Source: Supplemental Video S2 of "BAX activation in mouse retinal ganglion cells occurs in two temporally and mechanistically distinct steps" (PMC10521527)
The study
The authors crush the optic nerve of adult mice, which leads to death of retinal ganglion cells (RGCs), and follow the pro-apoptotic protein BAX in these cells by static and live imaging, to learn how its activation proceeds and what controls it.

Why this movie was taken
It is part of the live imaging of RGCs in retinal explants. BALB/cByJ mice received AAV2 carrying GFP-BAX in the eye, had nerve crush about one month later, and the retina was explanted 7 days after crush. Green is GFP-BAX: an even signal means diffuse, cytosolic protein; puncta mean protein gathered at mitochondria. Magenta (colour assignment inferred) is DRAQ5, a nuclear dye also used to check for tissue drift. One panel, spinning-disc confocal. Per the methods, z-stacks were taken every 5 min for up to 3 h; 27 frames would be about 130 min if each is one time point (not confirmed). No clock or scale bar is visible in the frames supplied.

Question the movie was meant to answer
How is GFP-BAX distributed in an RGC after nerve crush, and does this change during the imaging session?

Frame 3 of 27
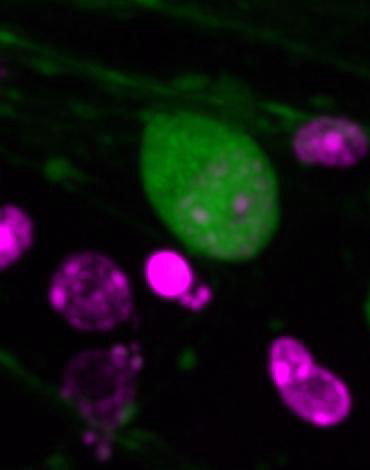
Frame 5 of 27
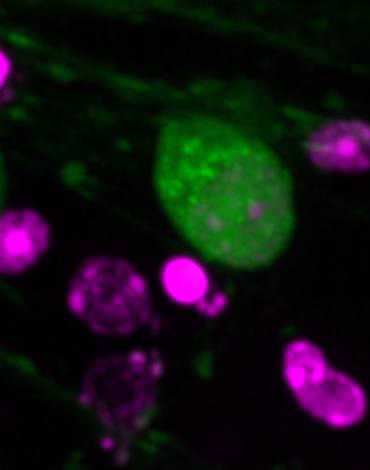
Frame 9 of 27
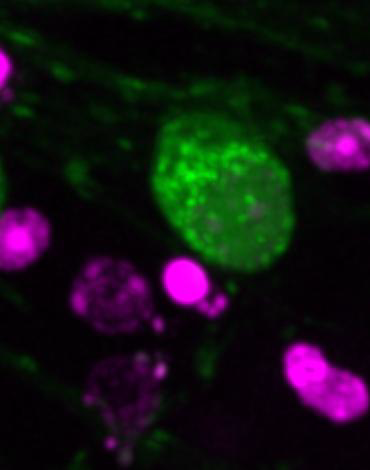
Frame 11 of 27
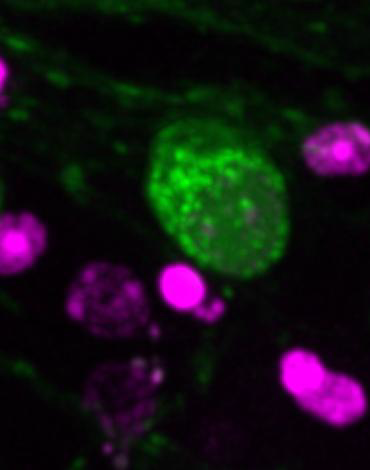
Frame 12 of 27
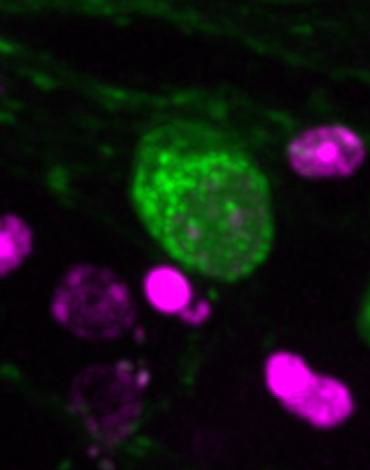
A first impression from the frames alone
Gathering is abrupt but dispersal is slow. Puncta appear within about one interval after the first mottling and are dense by frames 6-8, whereas dispersal takes about ten frames (14-24). Inference: a cooperative, switch-like trigger turns recruitment on, and slower removal empties the puncta once the trigger weakens. The asymmetry could separate a cooperative on-step from a roughly first-order off-step, giving a handle on what controls BAX in neurons.

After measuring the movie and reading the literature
Cell-death protein gathers gradually, disperses somewhat slower
In this one injured retinal neuron the cell-death protein BAX gathers into spots gradually, not abruptly, and leaves them about as fast or up to about 1.5 times slower once diffuse glow is removed; the paper already reports slower leaving.

First, what could not be tested: this is one cell, the only other movie shows no dispersal, and true on/off rates need FRAP or photoactivation. Mechanism is untested, and several measures go against a symmetric reading.

After optic nerve crush, this retinal ganglion cell gathers GFP-BAX into puncta and then releases it. The first reader saw abrupt gathering and slow dispersal, and inferred a cooperative on-switch with a first-order off-step.

The sequence is real: mottling at frame 3, clear puncta at frame 4, fading from about frame 14 to 24. Gathering is not abrupt. Contrast climbs until frames 11-13 and is only about half to two-thirds complete at frames 6-8, where it looks dense. The two cells in the other movie also gather gradually.

Is dispersal slower? Raw locus maxima say yes, 2.2-fold, in 34 of 37 loci. After local background subtraction, 27-33 of 38-40 loci are still slower, by 1.3-1.5-fold. Using nuclear diffuse signal or the cell median as a divisor, no width difference remains (23 of 41 and 22 of 38 loci). Eight of ten tiles fall more slowly, while whole-cell contrast is nearly symmetric. So a modest slowing is likely, and its size depends on the correction. Bleaching does not explain the fall. Nuclear dye dips during the rise, so a depth shift may have shaped that side.

The fall fits a logistic better than an exponential in five of five measures; the rise favours a logistic in only two of five. Neither half of the proposed mechanism is supported.

The source paper reports this comparison from five cells including this one: OFF is slower than ON, which it takes to imply a distinct mechanism. Its method uses raw maxima at each locus after a general background filter, with no described local subtraction of diffuse protein. In this cell, nuclear diffuse GFP falls, then refills to its original level within 2.5 frames and overshoots. Diffuse protein returning under puncta plausibly flattens the raw fall; that is inference from one 8-bit rendered movie.

BAX leaves mitochondria with a half-life near 70 s in mammary epithelial cells. If neurons are similar, both ramps could follow a slowly changing upstream signal. The recruitment-method paper warns that such curves may reflect a balance of arrival and removal.

Verdict: slower dispersal is already published. What is left is a caution about its size in one of five cells, worth checking on the authors' z-stacks.

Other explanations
1. Cooperative switch on plus first-order off (first reader). For: sharp foot at f3-4; slower fall on most locus measures. Against: graded rise, logistic fall (5 of 5), logistic rise in only 2 of 5. About 10%.
2. A truly slower, distinct retrotranslocation process (source paper: 5 cells, 22 ON and 16 OFF loci, P<0.0001). For: locally corrected loci and tiles remain slower off. Against: with nuclear or cell-median normalisation no width difference remains (p 0.5-0.55), and diffuse signal refills quickly (2.5 frames to its original level). A real, modest slowing: about 60%; compatible with the best explanation. A distinct mechanism is untested.
3. Focus or depth. Nuclear dye over the cell halves from 34 (f1) to 17 (f9) and is 32 by f15, so depth shift may shape the rise. It is 26-34 during f13-23 while contrast falls, and neighbours stay sharp. About 20% that it materially alters the on/off ratio; it cannot be corrected without the z-stack.
4. Bleaching. Against: cell green mean rises to 115 at f22 as puncta vanish. Below 3% for the main fall; dimming in f23-27 is unexplained and could affect the late tail.

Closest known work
PMC10521527 (opened; source, nearest): same cell, same ON/OFF comparison, OFF slower in 5 cells. Left as new: only that in this one cell the size of the asymmetry depends on how diffuse signal is handled.
PMC3594749 (opened, passages): dynamic BAX exchange, off half-life about 70 s, reversible accumulation on loss of adhesion; epithelial cells, no ON/OFF ramp comparison in neurons.
PMC5589231 (opened, passages): the sigmoid recruitment method; warns that the curves may reflect recruitment against retrotranslocation. No reversal phase.
PMC10246290 (not opened; preprint of the source). PMC5864878, PMC5020405 (not opened; abstracts only): retrotranslocation modelling and VDAC2.

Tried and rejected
My first title, that the two steps have similar speeds, was dropped: 8 of 10 tiles and most locally corrected loci fall more slowly. Saturation, repeated frames and bleaching as causes of the fall. Focus as the cause of the fall, though not excluded as an influence on the rise. The 3-6-fold asymmetry from raw sigmoid fits is not relied on, because many OFF fits were poor. Locus choice at frames 8, 11, 12, 13, 16 or 17 made little difference. Which background is right is not settled: local percentiles may include puncta haze, nuclear signal may miss cytosol.

